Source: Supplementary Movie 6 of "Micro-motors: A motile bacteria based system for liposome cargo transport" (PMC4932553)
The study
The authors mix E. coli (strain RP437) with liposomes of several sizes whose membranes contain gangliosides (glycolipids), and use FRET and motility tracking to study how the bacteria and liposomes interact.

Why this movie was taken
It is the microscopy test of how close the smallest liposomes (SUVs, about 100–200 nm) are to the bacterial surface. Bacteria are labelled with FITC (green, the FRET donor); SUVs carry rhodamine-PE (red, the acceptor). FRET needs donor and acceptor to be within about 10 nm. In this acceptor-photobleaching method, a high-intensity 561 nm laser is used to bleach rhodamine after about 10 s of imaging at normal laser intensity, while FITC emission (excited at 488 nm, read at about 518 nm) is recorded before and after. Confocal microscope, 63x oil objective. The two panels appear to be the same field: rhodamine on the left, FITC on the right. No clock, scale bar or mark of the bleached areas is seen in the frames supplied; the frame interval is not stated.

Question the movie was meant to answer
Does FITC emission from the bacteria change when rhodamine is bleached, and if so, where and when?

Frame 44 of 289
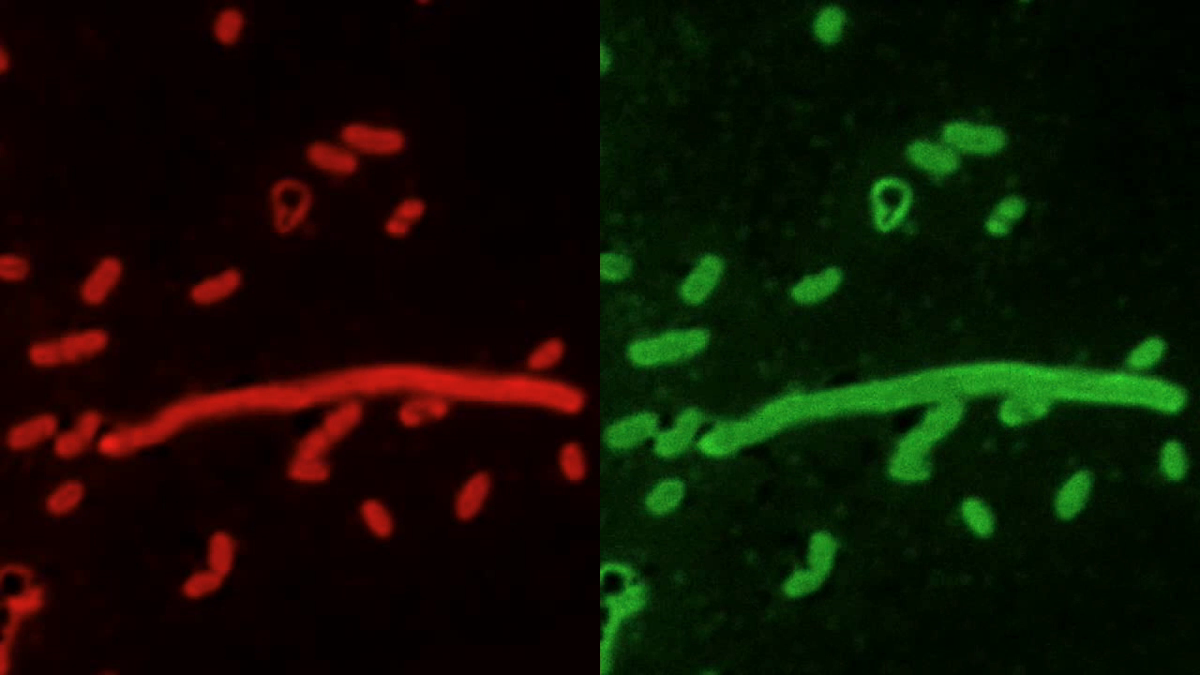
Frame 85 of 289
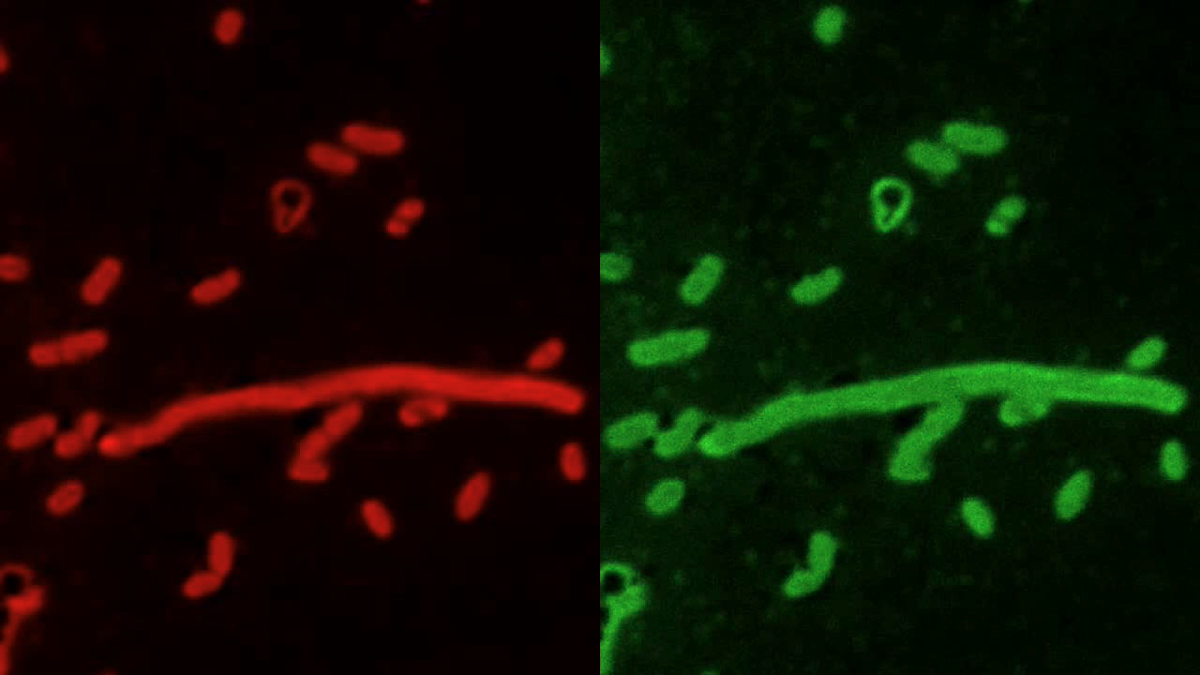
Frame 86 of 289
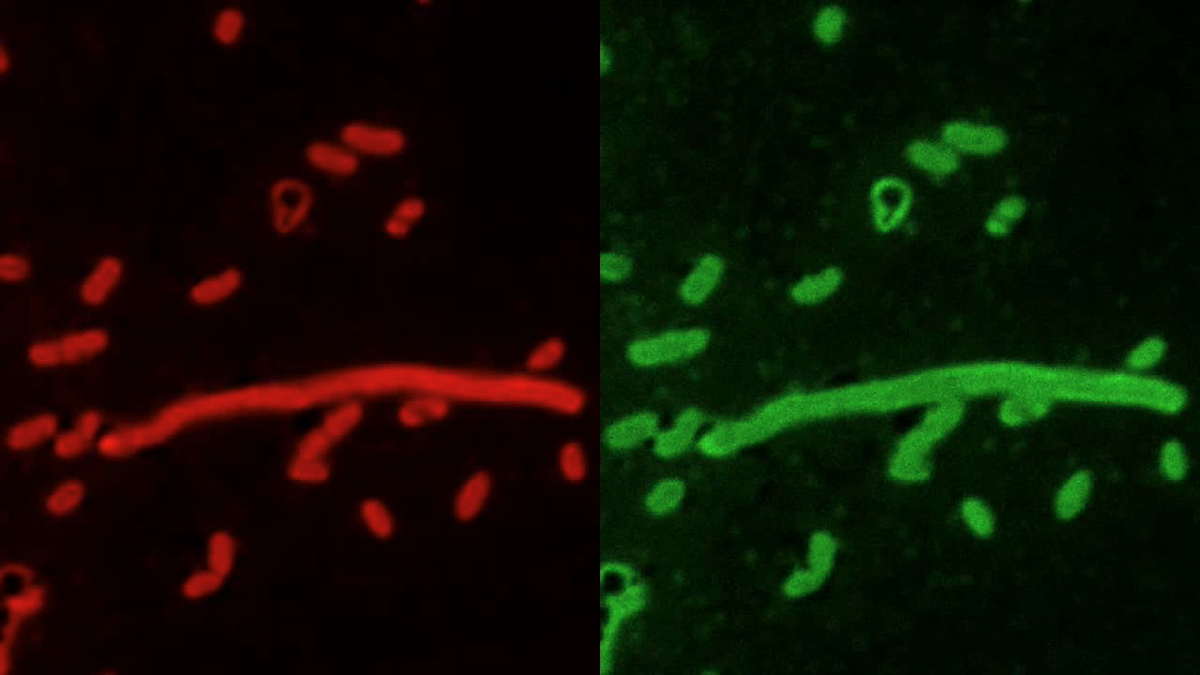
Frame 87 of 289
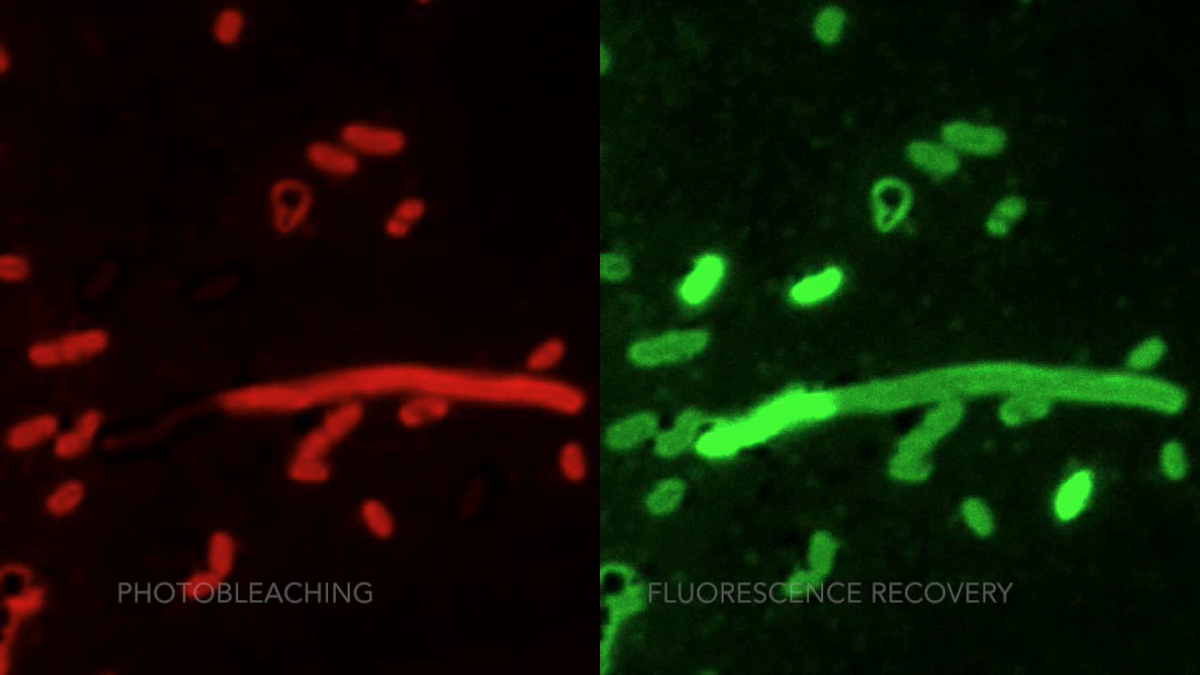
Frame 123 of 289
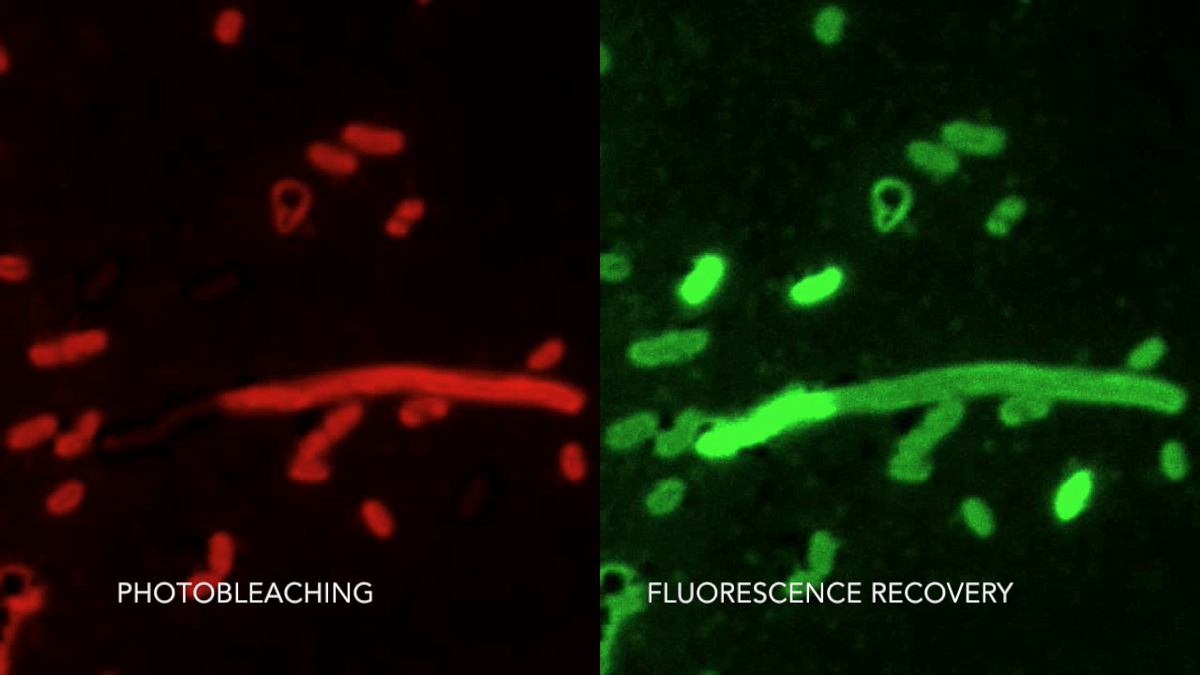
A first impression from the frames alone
FITC release looks too large for sparse point contacts between round SUVs and the envelope. Frames: rhodamine falls by about 90% and FITC in the same envelopes at least doubles, reaching the display ceiling; unclipped margins rise nearly threefold. Established: FRET needs about 10 nm. A round 100-200 nm vesicle touching at a point puts only a small part of its bilayer that close. Inference: a large share of envelope FITC had acceptor within range, which favours dense packing, flattened or ruptured SUVs, or rhodamine-PE passed into the outer membrane. The background treats SUVs as lying close to the surface, but this size of release asks whether they are still vesicles. Clipping and an unknown display curve prevent a true efficiency, and photoconverted rhodamine could inflate the gain.

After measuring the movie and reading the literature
Large FITC recovery; vesicle shape not settled
In all four places where the red liposome dye was bleached, the green dye on the same E. coli brightened past the top of the recorded range, so the paper's transfer figure is probably too low, but this one movie cannot say whether the attached vesicles are packed, flattened or fused.

What the movie cannot test comes first. There is no rhodamine-only bleach, no unclipped or lifetime record, no lumen dye and no usable dye fraction, so neither photoconversion nor vesicle integrity can be settled.

The first reader saw a real event. In 4 of 4 bleached regions (three rods and a filament end) rhodamine falls by 86-88% and FITC jumps in the same place, while other cells hardly change. The doubling is a floor, because all three rod cores sit at 249 with almost no pixel variation. Unclipped flanks give x2.8-3.1 after background subtraction, but two measurements pull lower: a free straight-line fit has slope 1.9-2.1 plus an offset, and slow bleaching in 11 untreated objects, extrapolated in a straight line, reaches only about x1.8. The gain is therefore two- to threefold, E about 0.5 to 0.65.

The paper already plots this: Fig. 2F shows FITC about 123 to 245, and the text gives 40-50%. What is added is that its microscopy value is probably limited by saturation.

The step from size of release to vesicle shape is partly supported, and only by a model. Packed, touching round vesicles 100-200 nm across give mean E of 0.07-0.36 at R0 5.5 nm, but vesicles 50 nm across, or a longer R0 with heavy dye loading, reach 0.5. Sparse point contacts look unlikely; intact vesicles are not ruled out.

Two measurements bear on the layer. A coat of 100 nm vesicles should make red 3-4 px wider than green (with an inferred scale). Green is instead wider in 8 of 8 rods. The sign weakens if the red display is compressed (7, 6 and 4 of 8 at gamma 0.8, 0.7 and 0.5), but red is never 3 px wider in any rod. Second, the bleach edge on the one filament stays at 10.1-11.1 px over five scans. A positive control shows that D of 0.003 um2/s would have widened it to 12.2 px. A lipid probe in the E. coli inner membrane does redistribute. This weighs against a continuous fluid bilayer or freely mixing lipid, two of the reader's options in their simplest form, unless the filament is septate or dead or the lipid is held in an immobile leaflet.

A thin immobile layer fits both, but that is inference from eight rods and one filament in one movie. A dense coat of small vesicles stays a live rival. Photoproducts remain uncontrolled. Merging of cationic liposomes with E. coli is already known; for ganglioside liposomes it is neither shown nor excluded here.

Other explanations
1. Dense coat of small intact vesicles, about 50 nm across (30%). For: enough transfer in the model; explains immobility. Against: red narrower in 8 of 8 rods as displayed; stated size 100-200 nm. 2. Continuous fluid bilayer from ruptured vesicles, or Rh-PE free in a fluid membrane (10%). For: efficiency, thinness. Against: static edge in the one filament. Positive control: applying D = 0.003 um2/s for 8 s to the measured edge gives fitted sigma 12.2 px and 0.01 gives 14.9, against 10.1-11.1 observed, so D above about 0.003 would have been seen, given inferred scale and about 2 s scans. Escape: septa, dead cells, poorly mobile outer leaflet. 3. Thin immobile layer: hemifused or flattened patches, lipid in the outer membrane, adsorbed dye (40%); no direct test. The remaining 20% is unassigned. 4. As a separate question, photoconverted rhodamine supplying much of the gain (15-20%). For: known for some dyes; would also scale with red lost. Against: bulk donor quenching does not need it. Not excluded. 5. Whole gain from clipping or display (<3%): other cells in the same frame do not change. 6. Red narrower only because of tone curve or focus offset: plausible; with red gamma 0.5 the sign is 4 of 8; a 0.2 um axial offset did not reverse FWHM in the model, though wall-peak spacing did shrink.

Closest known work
Nearest opened: PMC4932553 itself, same measurement and efficiency. Next: PMC10755748 (opened at passages): Rh-PE liposomes on E. coli by super-resolution; cationic DOPE liposomes merge with the outer membrane, with attachment and hemifusion; DOPC/DOTAP liposomes mostly give low coverage; neutral controls did not target the Gram-positive cells tested. Differs: cationic lipids, no ganglioside, no acceptor bleaching. PMC11543600 (opened at passages): blue-shifted photoproducts can bias measurements; the passages read test far-red dyes, so a warning only. PMC4276291 (opened at passages): FRAP shows a fluorescent lipid redistributing along elongated E. coli inner membrane, unlike the static edge here. PMC13253889 (opened at passages): cationic liposomes with E. coli, no FRET passage found. PMC2571114 and PMC9737989: search listings only. PMC3700910: not available. Left as new: that the published efficiency is probably limited by saturation, and that red is narrow and static in this movie; neither is a demonstrated mechanism.

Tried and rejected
Gain from cell centres: rejected, clipped at 249. Halo ratios of x4 and more: rejected, glow and background changes dominate. Background rise as a photoconversion test: inconclusive, contaminated by glow. FilU/filT rows in a check fell on empty background and are discarded. Filament half-edge widths: a branching cell touches it, not relied on. Object at (147,354) in the width table: branched, excluded. Correction: hollow-object wall peaks, called mixed in my first draft, are wider in green in 5 of 6 profiles and equal in 1, but it is one object. Movies s2 and s3: wrong labels and too coarse.

